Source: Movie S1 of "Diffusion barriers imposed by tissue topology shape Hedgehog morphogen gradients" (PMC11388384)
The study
The authors rebuild Sonic Hedgehog (SHH) gradients in cultured NIH3T3 mouse fibroblasts, where engineered "sender" cells secrete SHH into a dense layer of other cells, and ask how SHH gets from place to place and what sets gradient size.

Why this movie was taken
To follow individual SHH molecules live during gradient formation. Senders secrete SHH fused to HaloTag (SHH-Halo), labelled with a cell-impermeable fluorescent dye (JF549i in the tracking methods), and are cultured with unlabelled wild-type NIH3T3 cells. No SCUBE1 (a secreted SHH-binding protein) is added. TIRF microscopy, exciting roughly the first 100 nm above the glass. Top: raw images, shown with dark spots on a light background. Bottom: the same field with TrackMate software tracking overlaid (circles and black lines). Cell outlines are not marked. Images were acquired every 6 ms; the printed clock runs from 0 to 5988 ms. Scale bar 10 µm.

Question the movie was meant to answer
How do individual labelled SHH-Halo particles behave over time, and do they all behave alike?

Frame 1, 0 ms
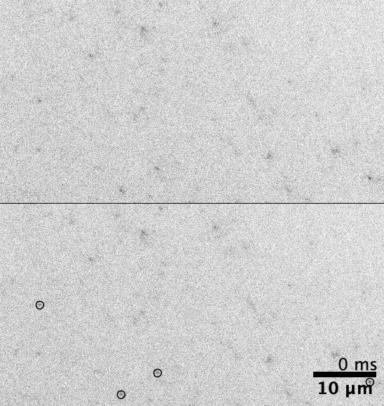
Sender fibroblasts are releasing Sonic Hedgehog into a dense fibroblast layer, and the film samples the ligand where cell undersides meet the glass. From other work, SHH carries cholesterol and palmitate, so it clings to membranes; Dispatched helps release it, SCUBE proteins can carry it in soluble form, and PTCH1 and heparan sulfate proteoglycans on cells bind it. With no SCUBE1 added, the test is whether each SHH-Halo particle stays put, slides along a membrane or diffuses through fluid. Because the dye cannot enter cells, it should mainly report SHH exposed outside them, although labelled ligand could later be internalised. At 6 ms per frame, a membrane-held particle should shift by roughly a tenth of a micrometre, whereas a protein free in fluid could move about a micrometre and blur or leave the thin illuminated layer.

At time zero, SHH is sparse: a couple of dozen faint spots are scattered without an obvious gradient across this small field. Some are compact, and TrackMate has marked four; others are broader smudges, perhaps clusters, moving particles or ligand slightly farther from the glass. One frame cannot separate these, and unmarked cell outlines leave open which surface holds each particle.

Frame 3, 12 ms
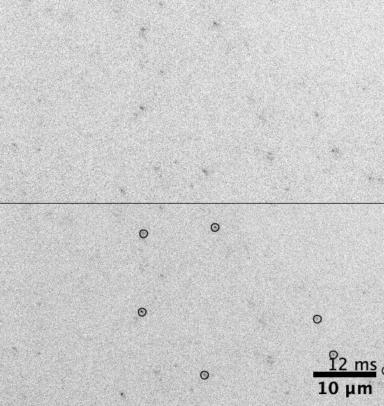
SHH already seems to fall into at least two groups: some particles hold their place, while others enter or leave the layer near the glass within 12 ms. At least five spots, including the pair near the top and the one low on the left, stay within about 0.2 µm of where they were. That is too little movement for a protein free in fluid, so these are probably held by a membrane, receptor, proteoglycan or matrix. Slow sliding and true immobility cannot yet be told apart.

A compact spot has appeared in the lower middle, several micrometres from any earlier bright spot. SHH probably reached the surface there from the fluid above, rather than sliding along a membrane, though dye blinking could look the same. A diffuse spot at upper left has sunk to background, through departure, bleaching or drift out of the lit layer, while the two at far left only fluctuate in brightness. TrackMate's circles do not settle this: it has dropped the lower-left particle, which is still visible.

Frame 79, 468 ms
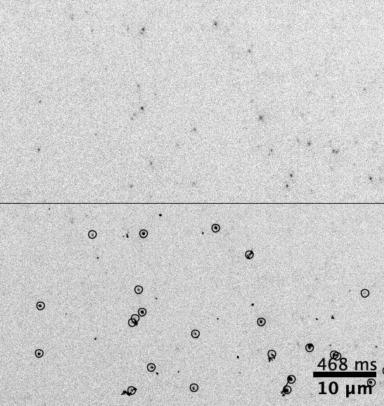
SHH-Halo now separates into at least three behaviours. Some particles are held fast: the pair near the top and the one below them on the left stay within about 0.2 µm for 456 ms, and their tracks collapse to dots. A freely sliding lipid-anchored protein should have gone farther: at the roughly 1.5 µm²/s quoted for membrane glypicans (PMC9918555) it would cover well over 1 µm. These are probably anchored, perhaps to proteoglycan, matrix, or a receptor cluster or endocytic pit.

Others wander. The lower-left particle drifts roughly 1 to 2 µm along a tangled path that doubles back, which fits membrane diffusion rather than directed transport. The long straight link at lower right is less certain: two particles lie there, and TrackMate may have joined them.

A third group visits very briefly. The lower-middle arrival seen at 12 ms is already gone at 24 ms, and several tracks now lack a particle, through release, bleaching or missed detection. Many more SHH particles are circled now, but the hazy background has faded, so easier detection may contribute alongside new arrivals.

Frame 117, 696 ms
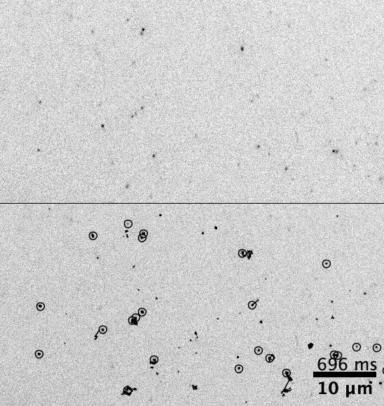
Anchoring of SHH now looks temporary for at least some particles, and motion can change within a single particle's visit. The one near the upper right first jitters within a patch well under 1 µm wide, then shifts about 1 µm between 576 and 624 ms and settles again. Membrane diffusion with brief trapping would do this, perhaps through cortical corrals or binding to proteoglycan or receptor, though a single jump proves neither.

Two particles that had held still, one near the top and one right of centre, disappear between 576 and 624 ms without drifting first. Either SHH let go into fluid or its dye bleached. The two at far left and the close pair at lower right remain, so some anchoring outlasts 0.6 s.

The lower-left wanderer has turned back over its own path, further evidence against directed transport. A bright particle appears left of centre by 696 ms; a fresh landing and a re-detected neighbour about 1 µm away are both possible.

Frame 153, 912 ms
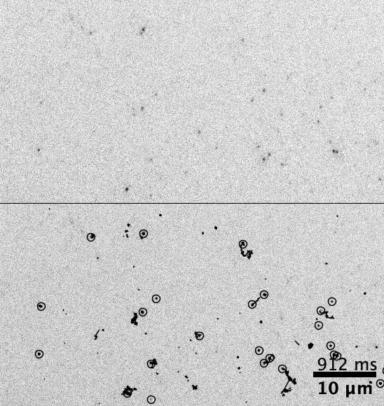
SHH is still alternating between pausing and roaming, now in more than one particle. The upper-right one holds still until about 732 ms, glides roughly 1.5 µm by 840 ms, then settles again. This second run rules out permanent anchoring and fits membrane diffusion, perhaps with transient trapping, although free diffusion alone also produces runs and lulls. It also dims as it sets off: a small SHH cluster may have shed a member, a dye may have bleached, or the membrane may have lifted from the glass. Farther right, another particle drifts about 2 µm by short steps between about 732 and 912 ms, as a lipid-held ligand could.

The bright particle left of centre at 696 ms is gone by 732 ms, when its fainter neighbour is back at its own site, so the two were separate and the bright one was a brief visitor, though bleaching remains possible. By contrast, the upper far-left particle drops out of tracking and returns at the same site, so a lost circle alone does not mean SHH was released. The close pair at lower right and the lower far-left particle remain fixed, extending their anchoring to about 0.9 s.

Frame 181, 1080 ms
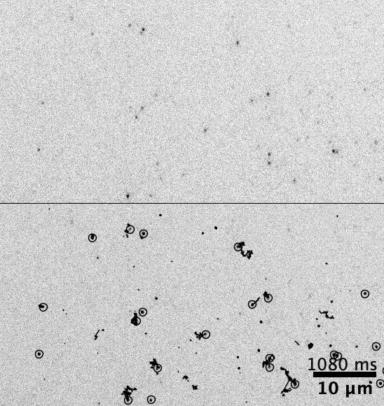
SHH-Halo keeps switching between holding and roaming, and one more particle that had held now starts to move. The one right of centre stays put until about 996 ms, shifts almost 1 µm by 1032 ms, then stays near its new site, while its neighbour over 2 µm away does not move. A shared cause such as membrane or stage drift is therefore unlikely, and movement of that one particle, perhaps on release from a local trap, fits better. The upper-right particle, paused since its last run, also moves on by about 0.6 µm after 1032 ms.

At lower right of centre, a mobile SHH particle passes very close to a stationary one and is separate again by 1080 ms. Contact this close did not produce lasting clustering, though their tracks could have been swapped.

The lower-right track jumps about 3 µm between 1032 and 1056 ms, too fast for a lipid-held protein. Both ends of the jump are occupied at 1044 ms, so TrackMate has joined two particles. The far-right drifter leaves the tracking by 936 ms but stays faintly visible near its last position, so it has settled rather than left. The close pair and the lower far-left particle stay anchored past 1 s.

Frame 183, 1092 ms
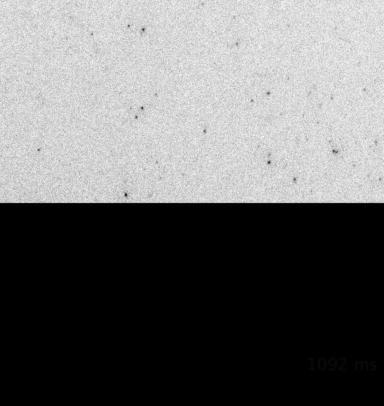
SHH-Halo keeps its mix of held and mobile particles over these 12 ms, with no clear change in behaviour. The tracking panel goes blank at 1092 ms, so the missing circles say nothing about SHH leaving the surface; only the raw image can be read here. In it, most compact particles, including the lower far-left one, the close pair at lower right and the present top pair (one long-held particle and a roaming one that has come up on its left), remain within about 0.2 µm of their earlier sites. Over so short a time that is expected for ligand held by a membrane or matrix, mobile or not.

The lower-left wanderer shifts about 0.3 µm, plausible for membrane diffusion but too small a single step to define a rate. The two particles that met at lower right of centre remain about 1 µm apart, and the upper one is now fainter. The upper far-left particle has faded almost to background. Because it vanished and returned at the same site before, blinking or a brief lift from the glass is as likely as release.

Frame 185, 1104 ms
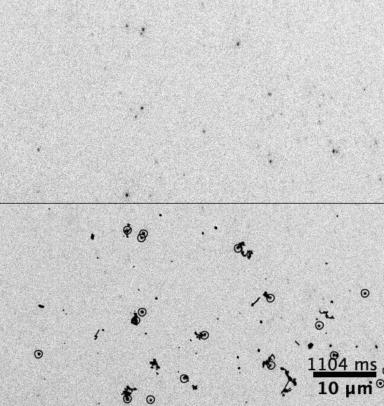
SHH-Halo loses a particle from the layer near the glass while most of the rest hold still or only dim. The mobile one at lower right, still clear at 1092 ms, is gone by 1104 ms, and its tangled track now has no particle. Bleaching, blinking or release into fluid would all look this abrupt; membrane diffusion would not carry it out of view in 12 ms. The neighbour of the particle right of centre sinks nearly to background, and a small spot at upper left dims but stays visible. The rest of the field does not dim with them: the lower far-left particle, the close pair and the right member of the top pair are as bright as before, so these changes belong to single particles.

The lower far-left particle, the lower-left wanderer and the top pair stay within about 0.3 µm, so they remain held or slowly diffusing. The SHH spot about 0.7 µm from the right member of the top pair, seen on and off before, is clear again: two particles held close together. The fainter partner from the lower-right encounter still holds its site, so it survived the contact.

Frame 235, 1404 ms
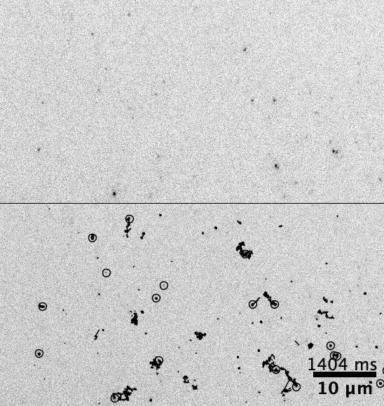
SHH-Halo particles keep going their separate ways, some roaming and others locked in place. The left member of the top pair, already a roamer, shifts about 1.8 µm by 1248 ms and lingers there; its long-held partner dims and is gone by about 1160 ms, while the spot beside that one flickers on at its own site. The lower-left wanderer moves about 1 µm by 1152 ms, lingers until about 1296 ms, then moves another 1 µm onto new ground. The upper-right particle drifts back over its earlier path. These differing directions favour membrane diffusion over flow or stage drift. Freely diffusing molecules also linger by chance, so the pauses alone do not show trapping.

The close pair and lower far-left particle stay fixed past 1.4 s, so some binding sites probably hold SHH more tightly. Several changes noted at 1104 ms now look like blinking, brief lift-off or missed detection rather than release: the neighbour right of centre recovers at its own site, and the lower-right particle reappears near its track's end. A held spot left of centre and one at the centre sink to background only in the last 50 ms or so, too briefly to tell release from blinking.

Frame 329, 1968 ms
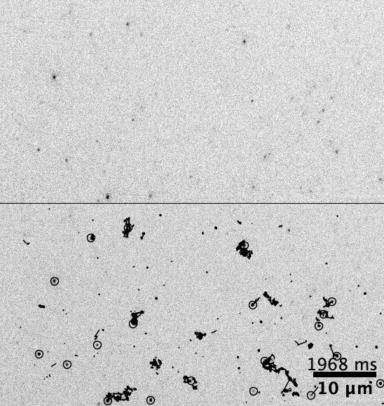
SHH-Halo keeps touching the surface while held and roaming particles share it. A bright particle appears at upper left at 1968 ms, absent 12 ms earlier and over 4 µm from the nearest recently tracked one. Membrane diffusion could hardly cover that, so it probably landed from fluid, though a recovering dye is possible.

Roaming continues without a shared direction. The lower-left wanderer lingers until about 1584 ms, moves nearly 1 µm by 1680 ms, then lingers again; its steps so far fit simple diffusion at about 1 µm²/s, typical of a lipid-held membrane protein, with no need for traps. The upper-right particle and the shifted member of the former top pair turn back over old ground. The upper-right one has stayed within about 3 µm for 2 s, which is on the small side for its step size but not clearly confined.

The lower far-left particle stays locked to nearly 2 s, but only one of the close pair at lower right is resolved after about 1.65 s. The mobile particle right of centre is lost by 1776 ms. Its neighbour drops out near 1600 ms and returns at the same site, as a blinking or briefly missed anchored particle would.

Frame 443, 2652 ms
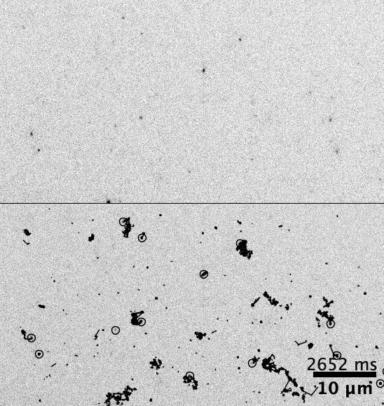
SHH-Halo continues to land briefly, anchor and roam, with more particles changing mode. The bright upper-left arrival is gone by 1980 ms, 12 ms after it appeared; another bright spot left of centre lasts only from about 2076 to 2100 ms. Visits this short fit SHH passing through the lit layer or binding for a moment, though bleaching or blinking could also end them. A particle newly bright near the left edge from about 2040 ms keeps within a sub-micrometre patch, with a gap of about 0.15 s, until 2544 ms, then shifts about 1.4 µm by 2652 ms, as membrane diffusion, perhaps after release from a trap, would.

One near the centre instead keeps its site from about 2100 to 2652 ms while its signal rises and falls many-fold, suggesting blinking or changing distance from the glass. The lower far-left particle remains locked past 2.6 s, whereas the upper-right one still reworks the same 3 µm. Plain diffusion at its step size would usually have spread somewhat farther, so loose confinement is possible but not established. The lower-left wanderer has probably reached the field's edge, where a spot persists uncircled, so its lost track does not show release.

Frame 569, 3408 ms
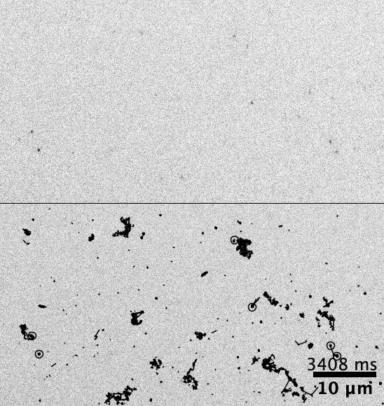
SHH-Halo now shows that a roaming particle can return to ground it has left, and that two can share it. Near the left edge, the particle that shifted about 1.4 µm is back in its original patch by about 2.8 s, passing through the space between, and stays around it until about 3.3 s. At 3240 to 3264 ms a second particle is present at the other site at the same time, about 1.8 µm away, so what lies there by 3288 ms is not simply the first one hopping back.

The centre particle is missing from about 2.7 to 3.0 s, returns to its site and is gone again by 3372 ms; blinking, lift-off or a second molecule at the same site would fit. The lower far-left particle stays locked past 3.4 s, but its signal steps up by half at about 3.0 s without any shift in position. A second SHH molecule may have joined it, or an unlit dye may have switched on. One right of centre also holds.

Meanwhile the former top-pair member wanders about 2 µm and then fades nearly to background. A bright particle at lower right of centre lasts only from 3288 to 3300 ms, as a brief visit would.

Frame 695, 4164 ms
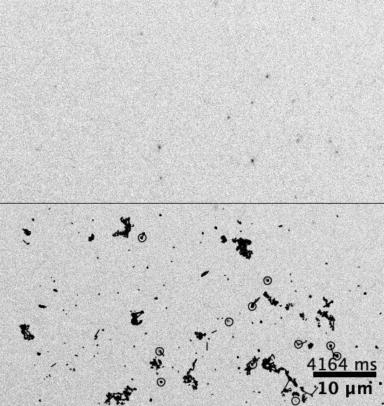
SHH-Halo still lands, anchors and roams, and even the longest-held particle now loses signal, in stages. The lower far-left spot drops to about a third of its brightness within about 25 ms near 3580 ms, then fades further, yet it keeps its exact site and is still faintly present at 4164 ms. A stepwise loss suggests several labelled SHH molecules held together, some of which bleached or left; Shh is known to multimerise on heparan sulfate proteoglycans (PMC4873810). Its stay therefore exceeds 4.1 s. One right of centre and two at lower right hold throughout.

The upper-right particle slides nearly 2 µm by about 3640 ms, then stays within a small patch until about 4140 ms before it is lost, again matching membrane diffusion that slows or becomes trapped, if it is one particle throughout. Near the left edge, a particle at the first site slides across to the second between about 3890 and 3980 ms. The two patches therefore lie on connected ground that a roaming particle can cross.

A bright particle at lower right of centre, present by 3792 ms, wanders within about 1 µm through 4164 ms: probably a fresh landing that remained membrane-bound. Several other spots show up at 4164 ms, one bright at lower left of centre, but how long they stay is unknown.

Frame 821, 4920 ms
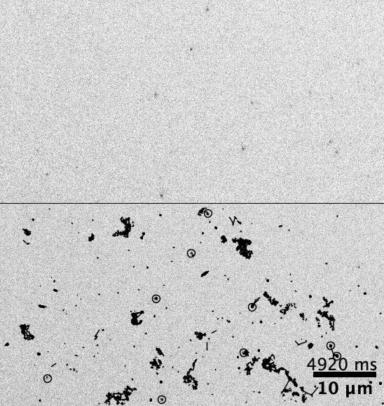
SHH-Halo keeps exchanging particles at the cell surface while a few remain anchored. The pair at lower right and the particle right of centre end where they began, with brief dropouts, and a faint remnant still marks the lower far-left site. The one left of centre roughly doubles in brightness at about 4.5 s without moving, as if a second molecule had joined or a dark dye had lit. The upper-left spot and one just above centre repeatedly vanish and return at the same sites; dye blinking or brief membrane lift-off explains this more simply than repeated binding.

Other stays are short. The bright spot at lower left of centre keeps within about 1 µm, dims near 4536 ms, recovers and is gone by 4920 ms. The bright lower-right-of-centre wanderer drops out of tracking by 4296 ms, but a faint spot lingers there and brightens again about 1.5 µm away by 4668 ms, so it is probably the same one.

Near the top edge, a particle jitters within about 1 µm, as loosely held SHH would. Nearby, a blurred visitor moves 1.3 to 1.7 µm every 12 ms from 4404 to 4452 ms, leaving zigzag links. That is tens of times faster than membrane diffusion, so it fits SHH moving in fluid, or several particles joined by TrackMate.

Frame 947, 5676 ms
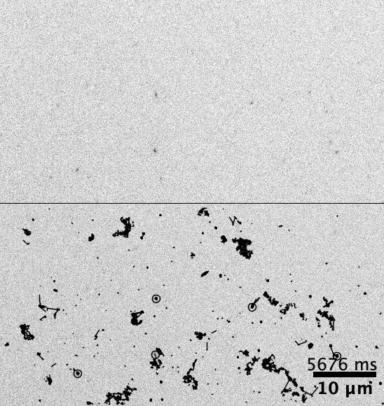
SHH-Halo keeps its anchored minority while others come and go, and fast visitors now appear. Particles just left of centre and right of centre hold their sites throughout. So does the lower member of the lower-right pair, whose partner drops out and returns. The faint remnant at the lower far-left site goes at about 5.25 s.

Near the left edge, a dim particle stays at one place from 5304 ms to the end, losing its circle at 5544 ms but not its signal. Around it, from about 5350 to 5500 ms, a brighter spot turns up at points 1 to 1.5 µm apart every 12 to 24 ms, smeared in some images and sharp in others, then is gone. One bright carrier diffusing far faster than membrane-held SHH, perhaps in the thin fluid gap under a cell, would fit, as would several molecules landing after local release.

Elsewhere, sites reappear: a spot above centre, seen until about 4920 ms, is absent until about 5490 ms, then returns within about 0.3 µm of the same place and goes again, and one at lower left returns at 5676 ms. Blinking, lift-off or rebinding at a favoured site all fit. The bright spot at lower left of centre at 5676 ms also lies within an old track patch. The top-edge particle stays within about 1 µm until about 5.2 s, then is lost.

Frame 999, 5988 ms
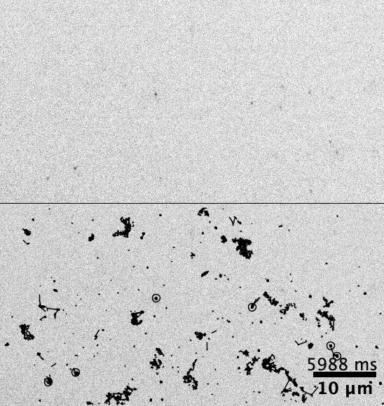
SHH-Halo ends the film as it has behaved throughout, with anchored, locally roaming and briefly visiting particles sharing the surface. Those just left and right of centre stay fixed. The lower-right pair drops in and out of tracking alternately at unchanged sites, so blinking or missed detection fits better than release, and the straight link between them is probably a tracking error.

Two lower-left particles shift only about 0.3 to 0.5 µm, as loosely held ligand would. The bright one at lower left of centre is missed at 5736 ms, returns by 5784 ms and is lost by 5880 ms. Near the left edge, two particles are circled at 5736 ms. One is the dim particle that has kept its place there since the fast visitors passed; the other is a visitor that lasts from about 5712 to 5736 ms.

SHH therefore does not behave uniformly. Its compact, tangled tracks suggest that without SCUBE1, membrane-held ligand explores only micrometres in 6 s, although freely diffusing SHH would mostly escape detection.

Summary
Sender fibroblasts release lipid-modified SHH, and the film samples this ligand where cell undersides meet the glass. Some particles stay anchored: two sites at lower right and one right of centre are occupied for nearly the whole film, varying by only about 0.05 to 0.12 µm, and the lower far-left one holds its site past 4.1 s, its last faint signal going near 5.25 s. (The "close pair" of my early notes, about 0.5 µm apart, is not the later lower-right pair, about 2 µm apart.) Others roam along tangled paths without a shared direction; the lower-left and upper-right particles diffuse at roughly 1.1 to 1.4 µm²/s, near the 1.5 µm²/s quoted for membrane glypicans (PMC9918555). The upper-right one is lost after about 4140 ms. Others visit for only 12 to 70 ms, and a few blurred ones move over 1 µm in 12 ms (4404–4452 ms; left edge, 5350–5500 ms).

Circled particles fall from about 25 at 912 ms to 18 at 1404 ms and six at 3408 and 5988 ms, and spots detectable in the raw images from about 41 at 912 ms to 14 at the end. Bleaching probably explains much of this, so neither disappearances nor the growing record of old tracks measures SHH turnover or accumulation.

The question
SHH-Halo particles do not all behave alike. Anchored ones collapse to dots (468–3408 ms), roaming ones leave tangled tracks (912 and 1404 ms), and brief visitors appear and vanish (12, 672–720, 1968 and 3288–3300 ms). One particle can also change behaviour, as the upper-right one seems to do at 576–912 and after 3640 ms.

The movie answers clearly that behaviours differ, but only partly what they are. Bleaching, blinking and linking errors limit measured stays, and freely diffusing SHH would be blurred or missed, so the size of each group is unknown. Without cell outlines, labelled receptors or a SCUBE1 comparison, the film cannot show what holds SHH, whether some is simply stuck to the glass, or how these motions build a gradient.

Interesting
1. SHH may switch between slow and fast motion. The upper-right particle's motion is more uneven than simulated diffusion at one constant rate, but the lower-left wanderer's pauses are no more than chance would give. Brief binding to proteoglycan or PTCH1 could cause true switching. Confidence is moderate for one particle; the cause is a guess. Test: fit motion states after heparinase treatment or PTCH1 loss.

2. The upper-right particle stays within about 3 by 3 µm for 3.4 s, somewhat less than free diffusion usually gives, then reaches about 5 µm across by 4.1 s. Cortical corrals, a small contact area or chance could explain this; confidence is low. Test: label membrane and actin, compare many tracks with simulated free diffusion, and perturb actin.

3. Some anchored sites may hold more than one SHH. The lower far-left spot brightens by half at 3.0 s, drops to a third at 3.58 s and fades in stages, all in one place; the site left of centre roughly doubles at about 4.5 s; and one above centre is reoccupied (4848–4920 and 5496–5556 ms). Shh multimerises on heparan sulfate proteoglycans (PMC4873810), but blinking dyes or a membrane shifting in the lit layer could look similar. Confidence is low to moderate. Test: two-colour SHH, to see whether different molecules use the same site, with clathrin, proteoglycan and sender markers.

